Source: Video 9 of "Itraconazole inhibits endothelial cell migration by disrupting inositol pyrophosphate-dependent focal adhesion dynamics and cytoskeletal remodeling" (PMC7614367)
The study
The authors ask how the antifungal drug itraconazole acts on cell migration, focal adhesions and the actin cytoskeleton, and whether the enzyme IP6K1, which makes the inositol pyrophosphate 5-InsP7, is involved. They use human umbilical vein endothelial cells and mouse embryonic fibroblasts (MEFs), either wild type or IP6K1 knockout.

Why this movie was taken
It is the wild-type, vehicle-only condition in a set of four (wild type or IP6K1 knockout MEFs, each with DMSO or 3 µM itraconazole for 24 h). These cells are wild-type MEFs treated with DMSO. They overexpress GFP (green), used here to show the cells and their movement; it is not described as marking a particular structure. Single panel, live confocal imaging on a glass-bottom dish. The methods state one picture per minute for 30 min; no clock is printed in the first or last frame. The matching figure has a 20 µm scale bar, but none is visible in these frames.

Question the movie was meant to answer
How do the outline, edges and position of wild-type control cells change over the recording, if at all, for comparison with the other three conditions?

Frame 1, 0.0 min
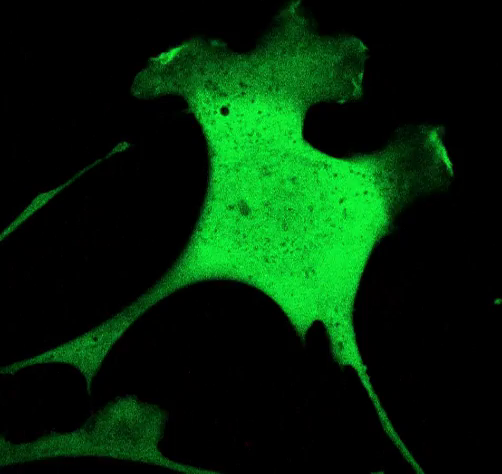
A mouse embryonic fibroblast crawls by polymerising branched actin, which pushes out thin lamellae, while integrin-based focal adhesions grip the glass and myosin II pulls the body forward and detaches the rear. IP6K1, which makes 5-InsP7, is present here and the cells received only DMSO, so this movie sets the baseline of edge activity and displacement against which itraconazole and IP6K1 loss will be judged. The GFP labels neither actin nor adhesions; it fills the cell, so its brightness mostly reports how much cytoplasm lies in the optical section.

The main cell is well spread and probably polarised. It extends a broad, lobed lamella and a smaller one beside it, both dim because they are thin. Bright streaks along their margins are probably ruffles, where the edge has lifted and folded into thicker cytoplasm. On the opposite side, the body tapers into two long processes, likely tails still anchored to the glass. The smooth concave edges between extensions suggest contractile tension between adhesive sites. Small dark spots in the thick body are probably organelles or vesicles that exclude GFP; a few larger patches within a slightly dimmer central zone may be nucleoli, although the nucleus has no clear outline. Neighbouring cells contribute a slender process and a blunt protrusion, which a faint strand appears to join to a side branch of the nearer tail. One frame cannot show which edges are advancing.

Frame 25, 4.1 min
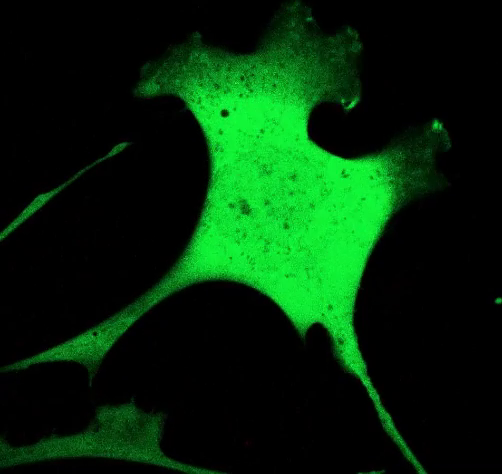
The fibroblast is turning over its leading edges within minutes without yet crawling forward. The streaks I called ruffles behave that way: on the smaller lamella, the fold shrinks and is gone by about 3.4 min, and a compact new one stands at its upper corner by 4.1 min. On the broad lamella, folds fade at one site and appear farther along the margin, ending as a small fold at its lower corner. Probably Arp2/3-driven actin assembly keeps pushing the edge, while retrograde flow and weak or short-lived adhesion let it lift and fold back. GFP shows only the thicker cytoplasm, so this mechanism is inferred.

These cycles bring little net gain in lamellar reach. The body, its concave sides and both tails hold their positions, as expected if adhesions balance contractile pull. A small flange beside the right-hand tail smooths away, and the neighbour's blunt protrusion becomes more jagged and pulls back slightly, so edge remodelling is not confined to one cell.

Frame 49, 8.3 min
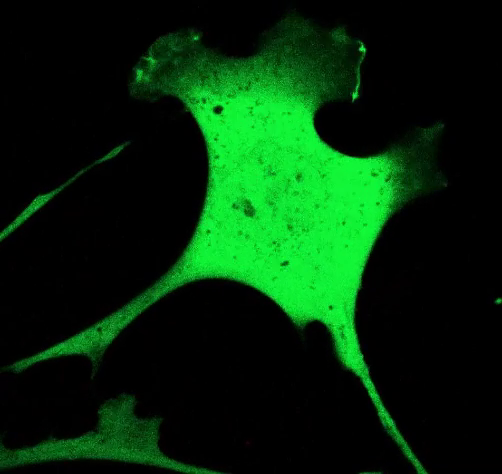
The fibroblast's broad lamella is now remodelling unevenly, as one lobe gains ground while others stall or thin. The lobe farther from the smaller lamella folds, flattens and folds again, and by 8.3 min it has filled out into a rounded front with ruffles lying behind its rim. This fits fresh actin-driven protrusion under an older fold being swept inward. The central lobe draws back slightly, and a long ruffle lines the margin facing the smaller lamella. That lamella folds at both corners at about 5.5–6.2 min, then flattens and dims, its margin hollowed between the corners.

Both tails hold, but the faint strand joining one tail's side branch to the neighbour fades as the branch tip draws back, and the small spur between the tails shrinks, probably through local adhesion release. The neighbour pushes out a finger while the edge beside it recedes. The body still shows little net travel.

Small dark spots in the body rearrange, as mobile organelles would, while several larger patches keep their spacing and creep together toward the smaller lamella, as nucleoli in one nucleus would.

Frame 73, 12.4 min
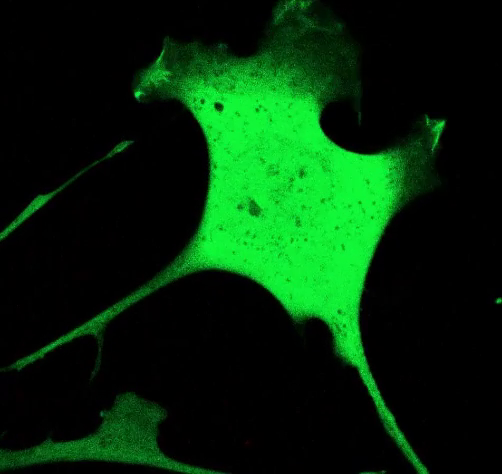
The fibroblast is starting to empty one of its tails while keeping hold of the glass. The tail nearer the neighbour's blunt protrusion begins to thin at about 9 min, then narrows and straightens, mostly after about 11 min, and the web at its branch shrinks toward the tail's axis. The tip of the side branch stays put as its base moves away, so the branch stretches into a thin strand resembling a retraction fibre, held by a residual adhesion. Myosin II tension is probably drawing cytoplasm into the body. Small dark spots, probably vesicles, shift bodyward along the tail, and the body's concave margin between the tails draws forward slightly. The other tail does the opposite: it has grown about half again as wide as at the start, so cytoplasm is leaving one tail while the other fills.

At the front, the central lobe now advances, its ruffled tip reaching the edge of view, while the far lobe crumples into folds; the gain I noted there was temporary. The smaller lamella resumes ruffling at both corners. Front extension and rear thinning together suggest early forward movement, but the body has barely shifted and the tail remains attached.

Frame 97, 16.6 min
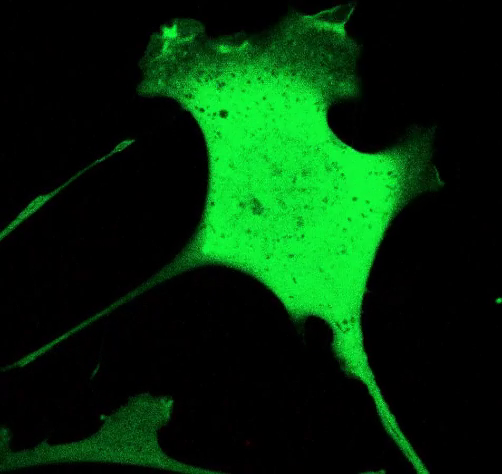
The fibroblast is shifting cytoplasm from rear to front while its nucleus barely moves. The emptying tail dims and thins down to its base. Its side branch loses visible connection by about 14.5 min, leaving only the tip on the glass; the strand either broke or became too thin to see. The tail's outer end holds, so adhesion there still resists the pull.

Meanwhile the thick, GFP-bright cytoplasm advances into the base of the broad lamella by roughly 5% of the body's width, and dark spots, probably vesicles, accumulate there from about 14.5 min. Microtubule transport or forward flow could deliver them, though thicker cytoplasm or a slight focus change could also reveal them. A larger vacuole drifts rearward, so motion is not uniformly forward. The probable nucleoli only creep, by less than 2% of the body's width.

The crumpled far lobe re-spreads into a rounded front, and new protrusion fills the notch beside it. The central lobe's tip, however, draws back slightly as ruffles run along its side, so protrusion is redistributed along the front. The smaller lamella switches folding from its upper to its lower corner.

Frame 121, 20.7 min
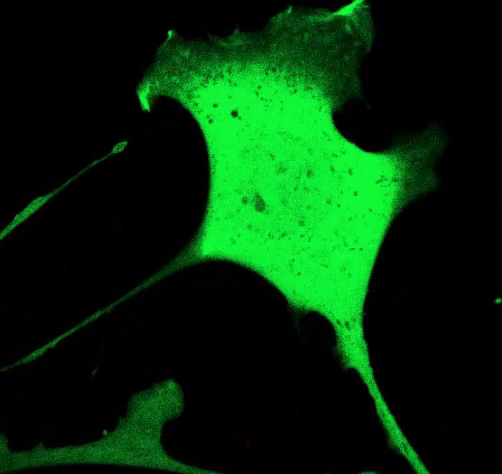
The fibroblast is moving its protrusive effort sideways along the front, trading ground in one lobe for ground in another. The far lobe fails again: a ruffle rolls along its margin by 18.6 min and shrinks to a curled fold at the lower corner, and the rounded front draws back, leaving pointed tips that probably mark lingering adhesion. The central lobe meanwhile widens toward the smaller lamella and builds a new ruffle at its tip from 19.7 min. The smaller lamella folds at both corners, then flattens and reaches slightly farther.

Thick cytoplasm and vesicles stay at the lamella's base with little further advance. The probable nucleoli keep up the slow sideways creep toward the smaller lamella that began at about 5 min, holding their spacing, and now also edge toward the front. Moving as a set supports their place in one nucleus.

Behind, the emptied tail holds, while the bulge at its outer end spreads into a longer swelling. The detached branch tip shrinks. The neighbour's protrusion lengthens into a smooth, rounded head as its flank recedes, and the other neighbour's process shortens slightly.

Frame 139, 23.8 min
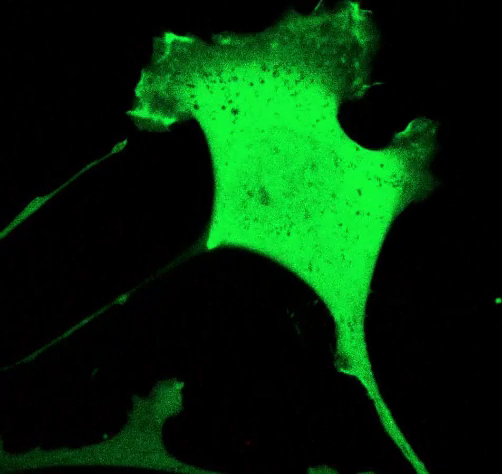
The fibroblast is now letting go of the glass at its rear, and its body begins to follow the front. The spur between the tails thins to faint strands by about 22.2 min and separates by 22.8 min, leaving specks on the glass, probably membrane remnants at old adhesion sites. The margin there then becomes one smooth arc, as expected when tension is no longer caught on that anchor. The rear corner and probable nucleoli shift forward together, by about 4% of the body's width, while debris on the glass stays put, so this is not stage drift.

The emptied tail dims further, and some of its remaining cytoplasm gathers into a bead that is distinct by 22.8 min and has slid toward the body by 23.8 min, when the stretch between them is barely visible. Membrane tension probably favours such pearling; in retraction fibres, raised tension makes membrane tubes bulge (PMC11900186). Along the other tail a brief swelling flattens, and the flange at its base folds up, but both tails still hold.

In front, the far lobe recovers again, spreading past its earlier curled corner and ruffling around its margin. The central lobe's ruffles spread down its side, and the smaller lamella folds at its upper corner with little gain.

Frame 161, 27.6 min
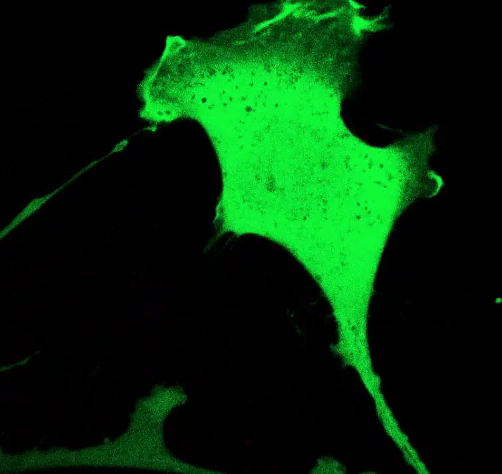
The fibroblast has lost its emptied tail, and its body moves forward with the tension released. By 25.0 min the tail is gone from between the cell and its outer anchor, where a short remnant persists. The remnant's free end draws back and rounds into a bright bead, leaving a speck behind. This fits a break under myosin-driven tension, with each end recoiling, better than whole-tail retraction, though one picture a minute misses the break itself. The former rear corner pulls in quickly, then slows, leaving short retraction fibres; a small fold grows beside them from about 26.4 min. The probable nucleoli shift forward too, more than half of the way by 25.0 min, so the nucleus follows the body.

The front gains little in exchange. The far lobe's lower corner recedes under a long ruffle, and a thin strand joins it to the neighbour's process by 26.9 min, perhaps through contact or trapped membrane. The central lobe's side recedes as ruffles gather into spiky folds. The smaller lamella's lower corner extends, then curls back. The other tail still holds, its outline now knobbly, probably from membrane slackening or folding.

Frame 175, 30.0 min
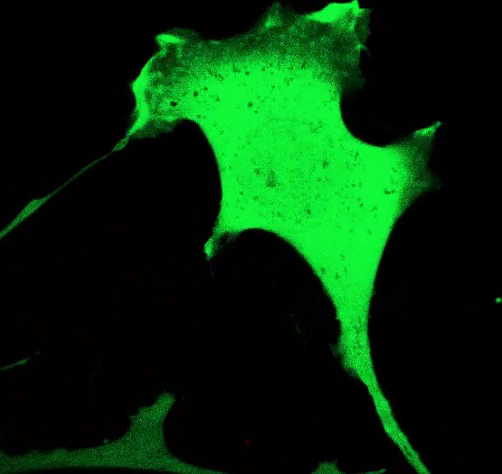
The fibroblast ends the recording with active edges but a paused body: the probable nucleoli barely move, so the forward step that followed tail loss has stalled. The rear corner now re-protrudes, as the small fold there spreads into a flange and by 29.1 min extends outward where the retraction fibres lay. Their residual adhesions may give new actin assembly a foothold, though membrane slack after recoil could contribute.

The far lobe pushes a rounded front beyond its ruffle and fills in its lower margin, then crumples along its outer rim by 30.0 min. Its lower corner now meets the neighbour's process directly, favouring cell contact over trapped membrane. The central lobe gathers its ruffles into one thick fold while the margin beside it recedes. The smaller lamella flattens its curled corner and folds at the other.

The remaining tail holds, nearly twice as wide as at the start and with a smoother outline, and the neighbour's rounded head narrows to a point. The wild-type baseline is thus vigorous edge cycling with selective rear release and a modest forward step: over 30 minutes the nucleus moves by about a fifth of the body's width and the rear margin by about a quarter, while the outer rim of the front hardly advances.

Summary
A fibroblast crawls when actin-driven protrusion at the front, adhesion to the glass and rear contraction are coordinated; cytosolic GFP shows the resulting shape and thickness, not the machinery. This wild-type MEF remodelled its front throughout. Ruffles formed, moved and faded within minutes, and lobes gained and lost ground in turn, so the outermost rim gained little reach, although the lamella filled its notch and spread along its lower flank.

The rear changed in steps. One tail thinned from about 9 min, lost its visible side-branch connection by 14.5 min, beaded by 22.8 min and was gone between body and anchor by 25.0 min. Its outer remnant recoiled into a bead. The spur between the tails separated by 22.8 min. Thick cytoplasm advanced into the lamella's base. The probable nucleoli crept sideways from about 5 min, then moved forward with the rear margin, fastest as the tail was lost. The body paused near the end while a flange grew from the rear corner by 29.1 min. The other tail held and nearly doubled in width. Myosin-driven release is the likely, untested cause.

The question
The control cell changes its outline strongly and its position modestly. Its edges ruffle, spread and retract in every frame compared, while the outer rim of the front ends near where it began. Comparing 0.0, 16.6, 23.8 and 30.0 min shows the rear losing a tail and spur and rounding into a forward-shifted arc. The probable nucleoli move by about a fifth of the body's width and the rear margin by about a quarter, while debris stays fixed; the cell's visible area falls only about 6%. The body thus moves into a lamella that was already spread. Neighbours also remodel their edges.

The movie answers clearly for this cell, but only partly as a baseline: one cell is nearly whole, the front touches the edge of view, no scale bar permits speeds, and nothing here compares treatments or genotypes.

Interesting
First, cytoplasm and probable vesicles fill the lamella's base as one tail empties, before it breaks, while the other tail thickens. Rear contraction may push cytoplasm toward the parts still held. The timing is clear, the cause uncertain, and thickness or focus could contribute. Volumetric imaging with a vesicle marker, with and without blebbistatin or nocodazole, would separate flow from transport.

Second, the rear corner re-protrudes where its retraction fibres lay, after the tail is lost. Residual adhesions may guide new actin assembly, or released membrane may spread passively. I am confident of the outgrowth, not the mechanism. Paxillin and LifeAct imaging, laser cutting of tails and Arp2/3 inhibition would test this.

Third, the far lobe meets a neighbour's process from about 26.9 min without abrupt withdrawal, although its outer rim crumples by 30.0 min. A barely detectable strand may already have crossed this gap by about 16–20 min, so the cells could have been linked earlier. Contact could weaken local protrusion, but this lobe crumpled earlier without visible contact. Contact is likely, its effect weakly supported. Two-colour labelling, longer recording and N-cadherin blocking would help.

